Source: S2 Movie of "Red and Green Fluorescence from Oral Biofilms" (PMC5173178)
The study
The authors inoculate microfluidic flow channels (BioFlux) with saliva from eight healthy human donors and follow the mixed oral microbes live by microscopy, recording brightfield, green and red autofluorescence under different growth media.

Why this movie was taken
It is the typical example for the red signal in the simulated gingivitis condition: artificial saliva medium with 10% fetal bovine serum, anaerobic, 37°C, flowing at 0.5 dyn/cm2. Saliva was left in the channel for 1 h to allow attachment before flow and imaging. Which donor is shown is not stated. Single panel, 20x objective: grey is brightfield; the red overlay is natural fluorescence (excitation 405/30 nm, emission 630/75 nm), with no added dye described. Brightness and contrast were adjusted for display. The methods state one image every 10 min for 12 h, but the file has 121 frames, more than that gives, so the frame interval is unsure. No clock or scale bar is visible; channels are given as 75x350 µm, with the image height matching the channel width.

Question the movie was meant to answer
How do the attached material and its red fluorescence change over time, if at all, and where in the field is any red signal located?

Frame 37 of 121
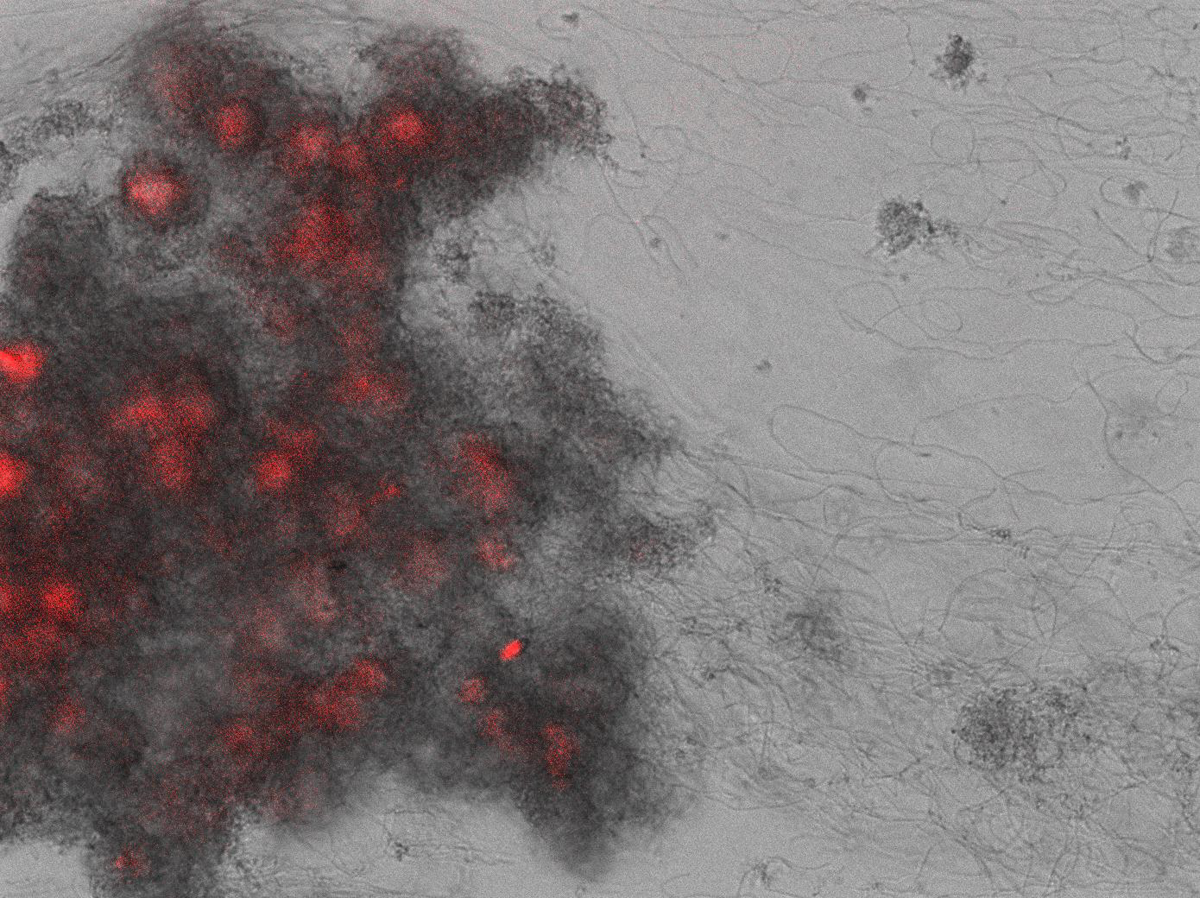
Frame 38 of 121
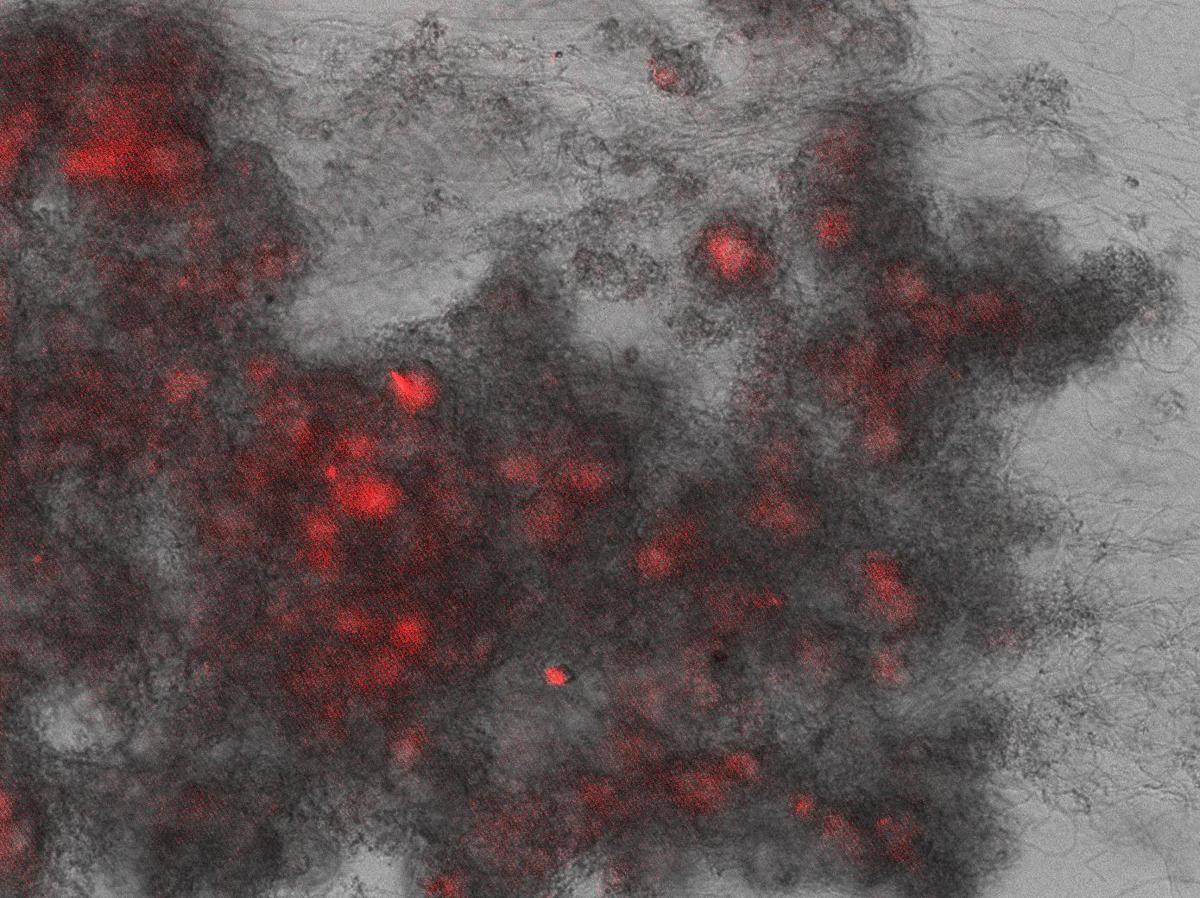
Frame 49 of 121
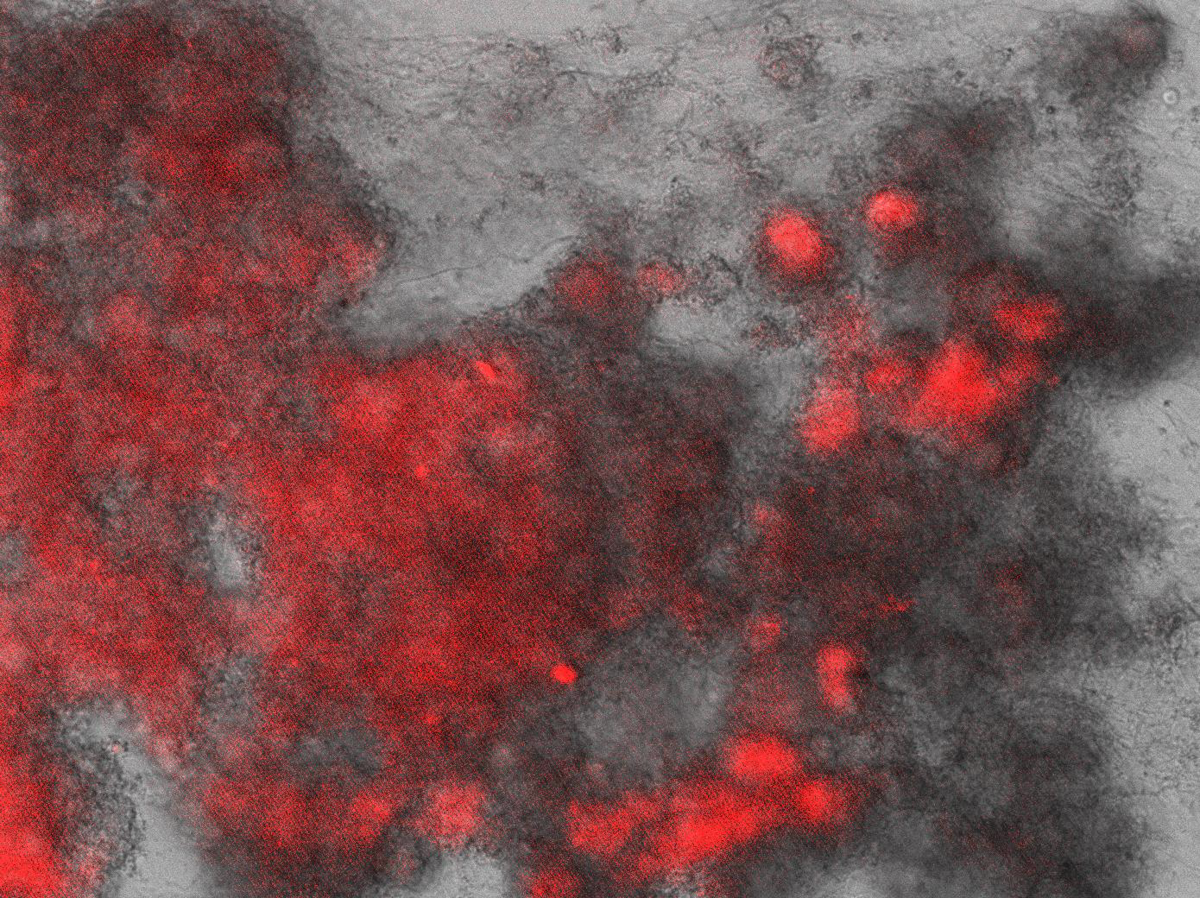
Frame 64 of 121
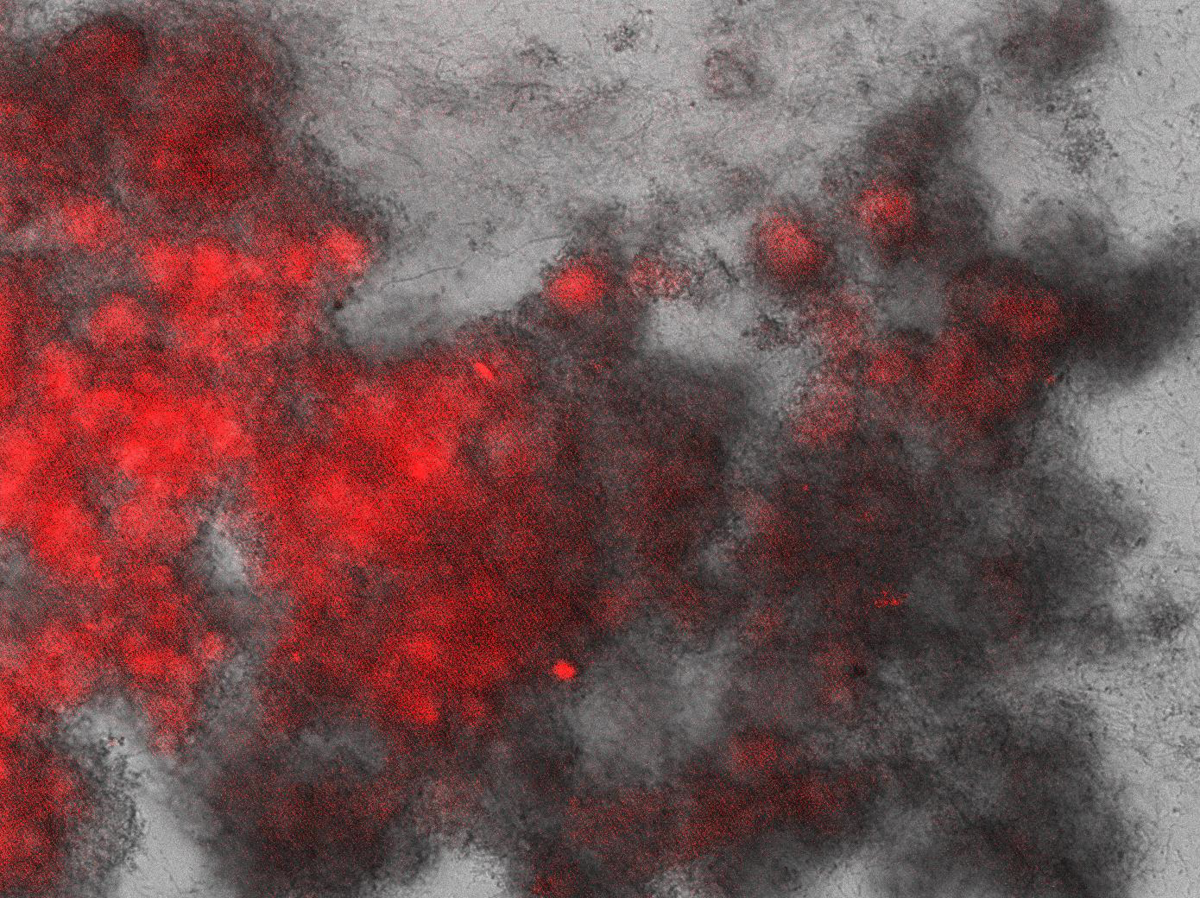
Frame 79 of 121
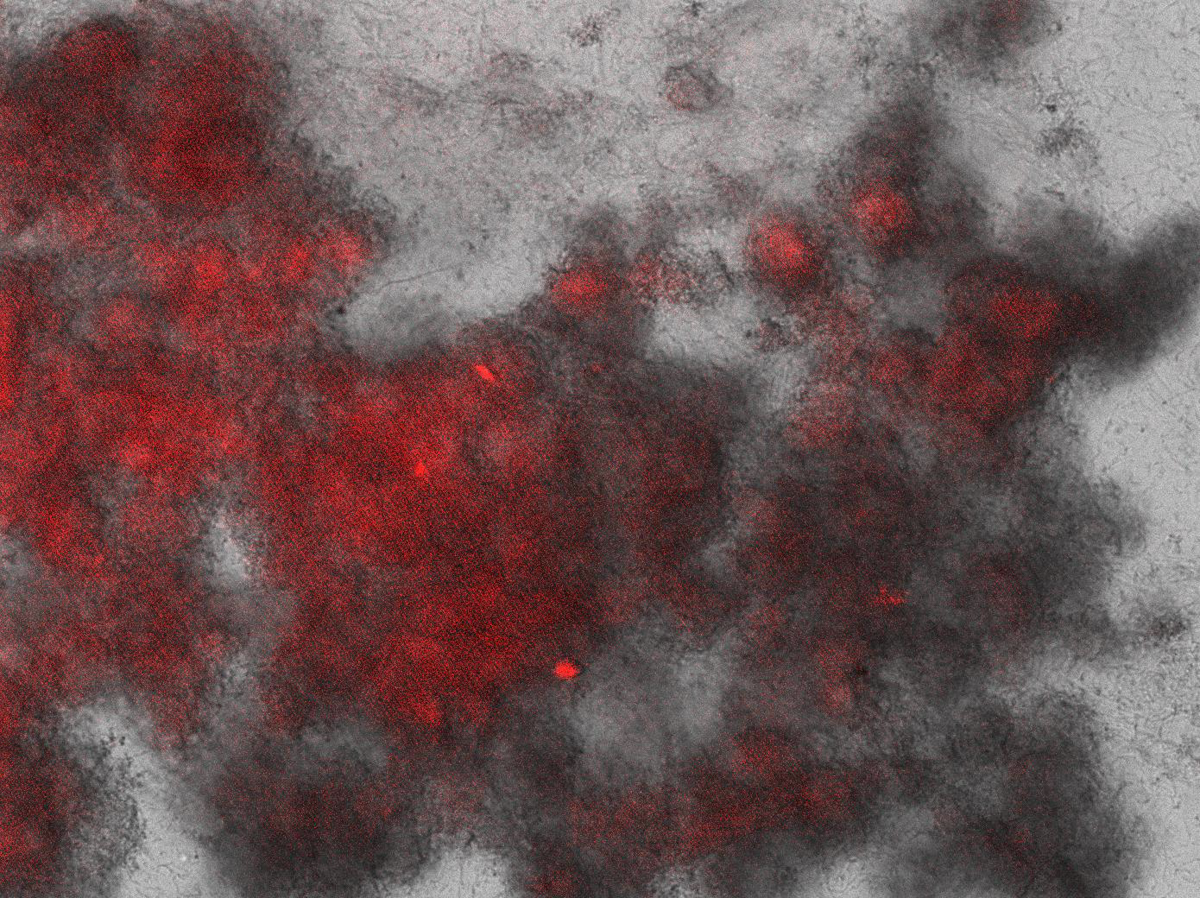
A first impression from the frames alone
Stationary clusters give one red flare each, out of step, and the broad order runs against the flow. Seen: lower clusters are strong by frame 49 and already weaker while the upstream half is still rising to its maximum near frame 55. The downstream upper group peaks around frames 52 to 55 and fades before the upstream half, which stays bright past frame 62. Holes and dark clusters stay in place. Opposite changes in one image act as an internal control: uniform lamp drift, display scaling or bleaching alone cannot give them. Inference: the source is locally regulated, perhaps a porphyrin pool that accumulates and is then converted or exported. The order argues against a cue simply carried downstream, but a depletion front, local age or composition could produce it. The movie does not identify the pigment.

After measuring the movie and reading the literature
Red glow sweeps diagonally through jammed dental plaque
In one stuck lump of lab-grown human mouth bacteria, natural red fluorescence rose and then fell in about four-fifths of the lump, starting at the lower and right-hand parts and reaching the upper left last, while green fluorescence in the same places did not fall with it.

First the limits. This is one mat in one serum movie, with display-adjusted images. The tests that would decide the cause (raw stacks, less violet light, spectra, a second serum field) cannot be run here. The one other stationary red mat, aerobic sucrose S6, does not repeat it: 0 of 141 blocks rise and then fall, although it stopped moving when already red.

What is seen is nevertheless firm. After the drifting bacterial mass jams, 161 of 201 mat blocks brighten in red and then fade at least 1.5-fold; two harsher corrections give 137 and 157. Most of the 40 exceptions are at the right edge. Parts do this at different times: the lower cluster peaks near frame 47, the right near 53, the middle near 57 and the left near 58. While the lower cluster fades, 536 small blocks brighten and 32 dim. Odd and even frames give the same timing map (r=0.994). The order is diagonal, lower right to upper left (rho -0.84 to -0.88), and persists more weakly inside the main body. 'One flare each' is only roughly true, since some spots were red before.

The paper's S1 movie is the green channel of this field. In 151 of 161 flaring blocks late green is no lower than at the red peak. Green itself makes a nearly uniform step near frames 56-60 and is then flat, so it shows no matching fall, not steady growth. This argues against lamp, focus and screening as the main cause.

The rise must be locally staggered. The fall is less certain: its rate is fairly uniform and varies with vertical position, as bleaching under uneven light could produce, though the authors saw no bleaching. Conversion, export, aggregation and pH remain. Porphyrin is inferred from the filter and from oral bacteria whose red emission depends on nutrients, pH and age. What orders the flare is untested. 'Against the flow' is unsafe, since loose gap material creeps left after jamming.

Matching Fig 5 by eye gives about 10 min per frame, so the flare falls near 8-10 h. Fig 5 shows this field at 6 and 12 h and misses it; Fig 4 and S1 Fig average it away; Figs 2 and 3 are brightfield of other fields. The text reports red as linear with biomass. I found no paper describing this local transient. It is a real, unreported pattern with an unsettled cause.

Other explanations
1. Whole-field artefact (lamp, scaling, focus) as main cause: about 0.03. For: 10% flicker and the green step. Against: opposite changes, three corrections agree (rho -0.84 to -0.88).
2. Porphyrin-selective bleaching makes the FALL, with staggered production making the rise: about 0.35. For: uniform loss, its y dependence, and S6's fall. Against: red rises for about ten frames under the same repeated light; the authors saw no bleaching. Test not available: reduced exposure.
3. Screening by growing pigment or thickness as sole cause: about 0.07. Against: brightfield barely changes and green does not fall. Re-absorption specific to red emission remains open.
4. pH or aggregation changes fluorescence without changing amount: about 0.2. For: Prevotella intermedia data in PMC4956196. Against: no pH measured, so untested.
5. Fragment composition or local age sets the order, instead of a front: about 0.3. For: clusters have distinct mean times; the right edge never flares. Against: timing still ranks within the main body (n=80, rho -0.49 and -0.40); x slopes are negative in 6 of 7 fitted clusters and y slopes in 5 of 7, though several clusters have only 6-16 small blocks and slopes differ widely.
6. Cue carried downstream by flow: about 0.1. Against: lower and right parts go first. But flow within the jam is unknown: gap material creeps LEFT, 4-15 px per 8 frames from about frame 51.
Rivals overlap and do not sum to one.

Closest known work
Nearest opened besides the source: PMC4956196 (passages): P. intermedia suspensions at 24-96 h; red fluorescence changes with pH and falls with culture age, shielding suggested. Same: red signal of an oral anaerobe can decline with age. Different: single species, days, no space, no rise-and-fall. PMC10137314 (opened, passages): red emission of oral species depends on nutrients; 3-day endpoint. PMC5173178 (opened, source): same field; growth-linked patchy red only. PMC4551553 (not opened): porphyrins measured in oral bacteria. Hope et al. 2011, photobleaching of red fluorescence in oral biofilms: seen only as a reference title in PMC4956196, not found in search 34; could bear on the fall. What is left as new: the hour-scale, place-by-place transient and its diagonal order in a living mixed oral mat. Nine searches found no report of it; titles and abstracts of open papers only.

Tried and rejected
Rejected as the cause: saturation, drift, whole-frame gain. Edge distance (rho 0.18) and brightfield density (-0.04) do not set the order. A 6 min interval conflicts with Fig 5. Withdrawn from the first draft: 'green kept rising' (a near-uniform step, then flat) and 'two- to sevenfold' (10-90% is 2.0-5.0 with gain, 1.7-3.6 with speck, 2.7-8.4 with background correction). The speck sits in red haze, so dividing by it over-corrects. A check failed on a missing folder; its work was rerun in a check. Frame differences could not show whether flow continues. Green half-rise (frames 58-60) is no wave control.

